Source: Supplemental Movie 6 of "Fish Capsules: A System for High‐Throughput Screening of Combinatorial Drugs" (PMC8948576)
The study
The authors use a microfluidic chip to orient awake, unanaesthetised zebrafish larvae and embed each in an agarose capsule, place the capsules in droplet arrays, add drugs in parallel, and image organs such as brain and heart.

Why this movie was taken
It is an example of the cardiac recordings. It shows part of one wild-type larva in a capsule, filmed without a fluorescent marker; grey levels are transmitted light only. In the analysis, heartbeat signals are taken from pixel-value changes in a region over the heart. Single panel; the supplement gives a 20x objective. Larvae in the screen were 6-8 days old. The printed clock runs from 0 to 39 s; scale bar 100 µm (printed "100 uM"). Not stated: whether any drug is present, and where the heart lies in the frame.

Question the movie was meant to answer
Can heart activity be followed over time in an encapsulated, unanaesthetised larva, and what movement is seen?

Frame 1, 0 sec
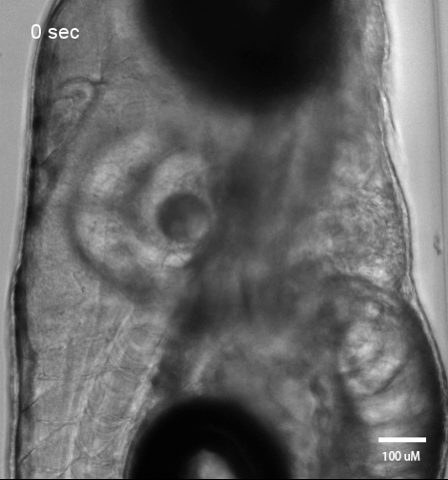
This is the head and front trunk of a living zebrafish larva in side view, its pigmented eye at one end and its gas-filled swim bladder at the other. Between them lies the inner ear, with a dense otolith inside its clear vesicle; behind the ear, the notochord runs beneath trunk muscle. The heart most likely occupies the finely textured ventral region between the jaw and gill area and the rounded front of the abdomen, which probably holds liver, gut and any remaining yolk.

In zebrafish generally, pacemaker cells at the venous inlet start each beat. Excitation spreads through the atrium, pauses at the atrioventricular canal, then drives the ventricle, which ejects blood through the bulbus arteriosus toward the gills. Larval hearts typically beat two to three times per second. The recording asks whether this rhythm can be followed without anaesthetic, which could itself depress excitability; jaw, gill or body movements may add to the signal.

At this moment the larva looks intact, with a smooth body outline, clear tissue and an inflated swim bladder. Chamber walls cannot be separated with confidence through the overlying tissue, and one still frame shows neither the heart's phase nor whether it is beating.

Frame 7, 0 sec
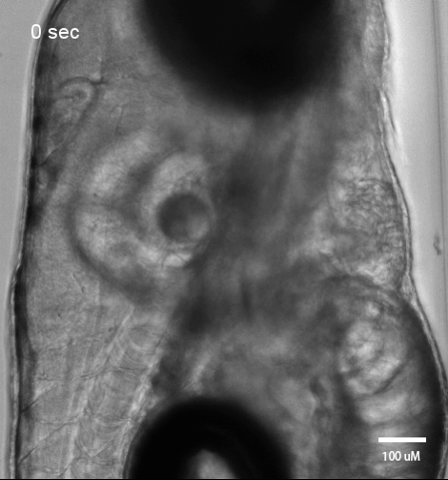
The heart is moving beneath the ventral skin, just in front of the abdomen, which supports the location suggested earlier. Within the first second, the diffuse texture there resolves into a rounded chamber with a sharp front edge and a mesh-like interior. The eye, otolith, notochord and swim bladder stay in place, so a whole-body twitch or drift of the capsule is unlikely, and a jaw or gill stroke is a poor fit.

The chamber is probably the ventricle, which in larvae of this age lies ventral and forward of the atrium. Its mesh could be muscular trabeculae, packed blood cells or both. Behind and dorsal to it, textured tissue has given way to a clearer wedge, as might happen if the atrium had emptied into a filling ventricle. That phase is a guess, since the sharper outline could also come from slower wall motion or a shift in focus. One change of shape shows movement but does not yet give a rhythm or rate.

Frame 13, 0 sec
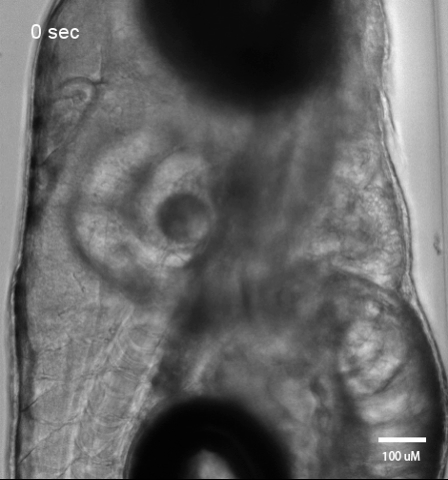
The ventricle has probably contracted and ejected much of its blood toward the gills. Its rounded front edge has drawn back and flattened, and the dark mesh inside has given way to paler, cobbled texture. Because the mesh vanished with the change in shape, it was probably mostly packed blood cells; the cobbling may be thickened muscle or trabeculae. An oblique line again joins the chamber's front to the ventral skin side, as it did at the very start; it is possibly the outflow tract or pericardial lining.

The chamber is already empty in the first new image of this interval and looks much the same in the second. With only about four new images per second, the contraction was too quick to follow, and the second emptied state could belong to a later beat. Dorsal and behind, grey texture replaces part of the clear wedge, perhaps as the atrium refills. A bright gap opens between heart and abdomen while the abdominal organs stay still, so the heart wall is probably pulling inward.

The steady eye, otolith and skin outline argue against body movement. Filling-like and emptying-like shapes within one second fit a beating heart, but do not establish a regular rate.

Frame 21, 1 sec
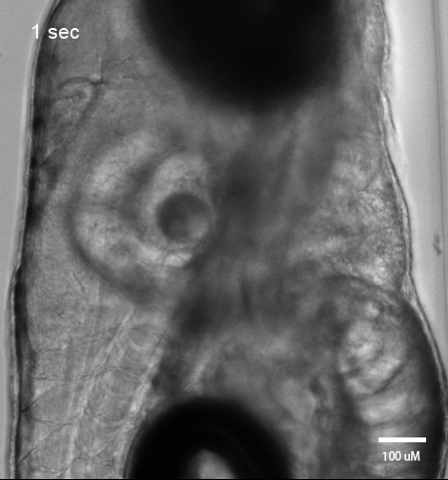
The heart keeps moving and has probably begun to refill after the contraction. The pale cobbles in the presumed ventricle give way to a finer, streaky grain that is slightly darker, while the front of the chamber stays the palest part. This would fit blood cells re-entering the chamber and spreading between its trabeculae, although relaxing or sliding muscle could look similar in transmitted light. The rounded, sharp-edged chamber seen earlier has not returned, so filling is still incomplete.

At the rear of the heart region, the bright gap beside the abdomen narrows and becomes streaky. The abdominal organs themselves do not move, so the heart is probably expanding back into the gap. Blood entering the chamber cannot be traced directly.

The oblique line at the front persists while the chamber texture changes, which suits a fixed lining or outflow attachment. Eye, otolith and skin stay still, so the motion remains local to the heart. No full cycle can yet be timed.

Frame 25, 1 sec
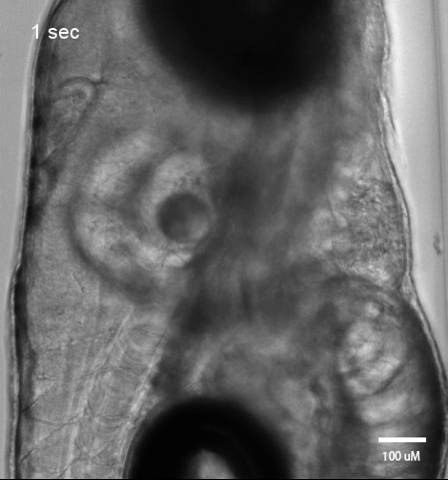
The ventricle has refilled, probably because atrial contraction pushed blood into it. The rounded chamber with its sharp front edge and dark mesh is back, and next to it, dorsally, a clear zone with a thin curved line has reopened where grey texture lay. That reciprocal exchange, now seen twice, strengthens the reading that the atrium empties as the ventricle fills. The curved line could be atrial wall or the atrioventricular junction, but no valve can be resolved.

The full shape appears in a single step, because only one new image falls in this interval. How quickly the chamber filled, and whether it paused before contracting, therefore cannot be told.

The oblique line at the front has gone, so it was probably part of the contracted heart or its outflow rather than the fixed lining suggested earlier.

Filled, emptied and filled states have now recurred with eye, otolith and skin steady. This supports repeated beating in the unanaesthetised larva and makes a focus shift unlikely, though one return cannot establish rate or regularity.

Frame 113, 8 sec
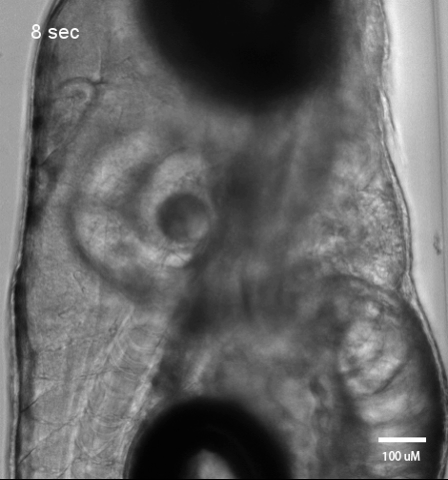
The heart is still pumping after several more seconds, passing through the same states as before. The emptied ventricle takes on a darker grain, probably as it relaxes and some blood enters. It then rounds up with its sharp front edge as the clear wedge opens dorsally, which fits atrial contraction topping it up. It has emptied again and is probably now relaxing, with textured atrium refilling the wedge. The oblique line at its front returns whenever the chamber is emptied, supporting its link to the contracted heart or outflow.

The succession of shapes repeats about every 1.8 s by the printed clock, but this is not the heart's own period. New images come only about four times per second and the heart looks alike in successive pairs, then jumps by about a third of a cycle. Images spaced unevenly across a faster beat would do this, so there is no sound evidence of bradycardia.

Outside the heart, blood cells keep changing position in the fine vessels between the trunk muscle blocks and in the small vessels around the ear, so blood is still circulating. The filled and emptied shapes match the earlier ones, giving no sign of failing contraction. Eye, otolith and body outline have not shifted, so the encapsulated larva holds still enough for the heart to be followed.

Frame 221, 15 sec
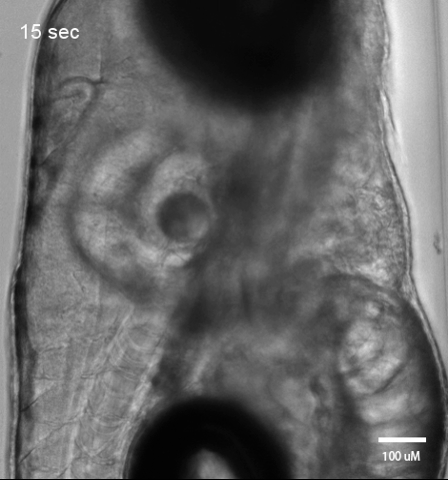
The heart keeps passing through the same pumping states through to 15 seconds, with no visible weakening. The partly filled ventricle rounds up as the clear wedge opens dorsally, then draws in as its blood-like mesh gives way to paler, coarser muscle texture. Textured atrium returns to the wedge, and the ventricle darkens again. Partly darkened stages are sampled often, so passive refilling probably takes up a good part of each beat before atrial contraction tops the chamber up. The ventricle is in such a stage now, grainy but not yet rounded.

As the ventricle empties, a bright cleft appears between it and the abdomen. This is probably the pericardial space exposed as the wall pulls inward, since the abdominal organs themselves stay still.

The shapes still recur roughly every two seconds, set by how the sparse images fall on the beat rather than by the pacemaker alone. Paired images that look alike carry different arrangements of blood cells in the filled ventricle, so they probably come from different beats rather than from a pause. The eye, otolith and skin hold their positions, so heart activity remains readable without anaesthetic.

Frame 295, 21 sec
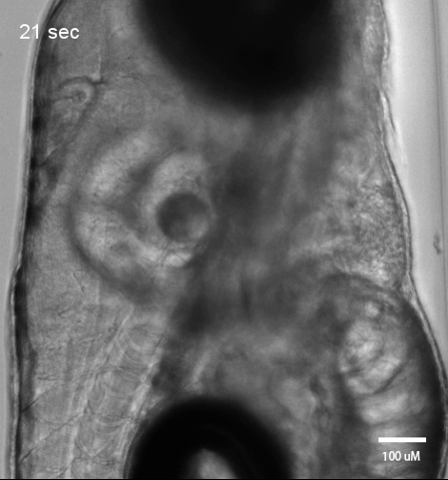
The heart keeps pumping through the same states with similar filled and emptied shapes, so nothing suggests progressive weakening over this stretch of recording. The ventricle is now refilling: its darkening, granular interior is probably blood spreading between trabeculae before the next atrial contraction.

The clear dorsal wedge that I read as atrial emptying opens only while the ventricle is rounding up or full, and is closed at the other stages caught. An atrium beating twice per ventricular beat should clear the wedge at a second stage as well, so a 2:1 conduction block is unlikely. The pairing of the chambers can be read from their shapes even though the beat is too sparsely sampled to give a pacemaker rate.

The cleft beside the abdomen opens as the ventricle empties and closes early in refilling. This supports its being pericardial space, with no sign of fluid building up around the heart. Blood cells still move through the trunk vessels, so the heart continues to drive a circulation. The eye, otolith and skin remain still.

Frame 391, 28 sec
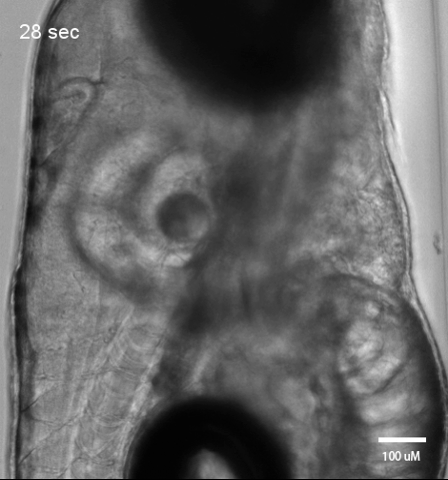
The heart is still pumping steadily, and its working state has not visibly changed since 21 seconds. The filled and emptied ventricle match their earlier shapes, and the order in which the shapes recur is unchanged, so nothing suggests failing contraction. The ventricle rounds up as the atrial wedge clears, draws in to its pale state, then regains its dark grain. It is now in that refilling phase. The sparse images still give no true duration for these phases.

The oblique line in front is absent from the full ventricle and from the first images of emptying. It is clear once the chamber is small and pale, lasts through early refilling, and goes as the ventricle rounds up. It could be the wall of the bulbus arteriosus, which in fish distends as it receives ejected blood and recoils while the ventricle relaxes, shielding the gills from the pressure pulse [PMC8875079]. That identity is a guess, since no blood is seen passing through it.

The eye, otolith and skin remain still.

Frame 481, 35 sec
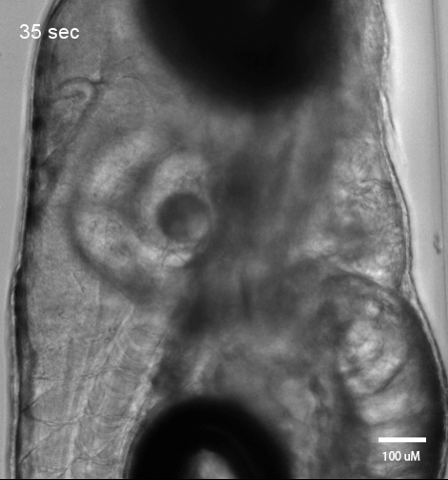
The heart is still pumping, and its working state has not visibly changed. The ventricle again empties to the same pale, cobbled texture with the oblique line at its front, then regains its dark grain and fills. The deep contractions therefore persist, with no sign of fatigue, though sparse sampling cannot rule out an irregular beat in between.

The ventricle has now probably just begun to eject. Its front edge is still rounded and sharp and the dorsal wedge is closing, but the dark mesh has thinned and the cleft beside the abdomen is already open. The wall nearest the abdomen may therefore pull inward before the front edge collapses, pushing blood toward the outflow at the front. If the images fall on the beats in the opposite order, the same state would be the start of filling; emptying is the more natural reading because the image just before shows a closely similar, slightly smaller chamber with no oblique line yet.

The eye, otolith and skin remain still, so the heart can be followed over tens of seconds without anaesthetic.

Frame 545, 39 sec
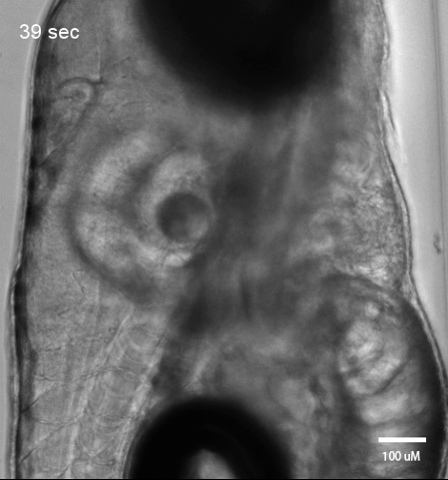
The heart is still pumping at the end of the recording, with unchanged states and depth of contraction. The grainy, partly filled ventricle rounds up as the dorsal wedge clears, empties to pale texture, then darkens again. It is now refilling, with the oblique line back at its front.

The cleft beside the abdomen stays narrow and streaky in the full ventricle and opens widely as it empties. This fits ventricular contraction drawing the wall away from the abdomen.

Blood cells are still shifting in the trunk vessels as actively as in the first seconds, so the heart's output has not visibly failed. With no obvious body, eye or gill movement at the sampled moments, shifting blood and muscle should dominate the pixel signal over the heart. Activity can therefore be followed for 39 seconds without anaesthetic. The true beat rate cannot be read from shapes that recur every two seconds or so, because too few images are shown per beat.

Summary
In zebrafish, pacemaker cells at the venous inlet drive the atrium and then the ventricle, which ejects blood through the bulbus arteriosus to the gills. Here the heart beats beneath the ventral skin, between the jaw and abdomen. The presumed ventricle rounds up with a sharp front edge and dark mesh as the dorsal wedge, probably the emptied atrium, clears. It then draws in and pales while a cleft opens beside the abdomen, and darkens again.

These states recur throughout 0–39 s with no loss of contraction depth and no visible pause. Blood cells keep moving in the vessels between the trunk muscle blocks and around the ear, so the beats drive a circulation. The wedge clears at only one stage of the cycle, so the chambers appear coupled one to one.

The apparent rhythm is not the true one. The movie holds about 160 distinct images, four per clock second, and the heart looks alike in successive pairs. Evenly spaced images of a slow beat would not do this. The blood-cell pattern in the filled ventricle is no more alike within pairs than between separate beats, so pair members probably come from different beats.

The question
The movie answers partly. Heart activity can be followed for 39 s in an encapsulated larva that the study describes as unanaesthetised. The movement locked to the beat is confined almost entirely to the heart, while eye, otolith, skin and trunk stay within about 1 µm. It is therefore mainly chamber wall and blood, rather than body motion.

The heart rate and beat-to-beat regularity remain unsettled, and the direction of the sequence is probable rather than proven. Drug effects cannot be judged without a stated treatment or control.

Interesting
1. The shapes recur about 34 times per minute, but the heart probably beats several times faster. If the clock is right overall and images alternate between short and long gaps, a beat near 150 per minute would give the observed steps in the natural order; one near 210 would give them in reverse. Control larvae of 5–7 days beat at about 190 per minute [PMC11413934]. Recording above 60 frames per second with frame times would settle rate and direction.

2. An oblique line in front of the ventricle appears after it empties, lasts into refilling and goes when it is full. It could be the wall of the bulbus arteriosus, which distends and recoils to protect the gills [PMC8875079]. My confidence is low, because neither blood passage nor a valve is resolved. The nitric oxide dye DAF-FM DA, which marks the bulbus [PMC10742054], with labelled red cells and fast imaging, would test it.

3. Jaw and gill show no obvious movement. Larvae of this age can take up enough oxygen through the skin [PMC4097112], or the agarose may restrain the jaw. Confidence is low, since brief strokes could be missed. Jaw movement and heart rate could be compared in free and encapsulated siblings at controlled oxygen levels.

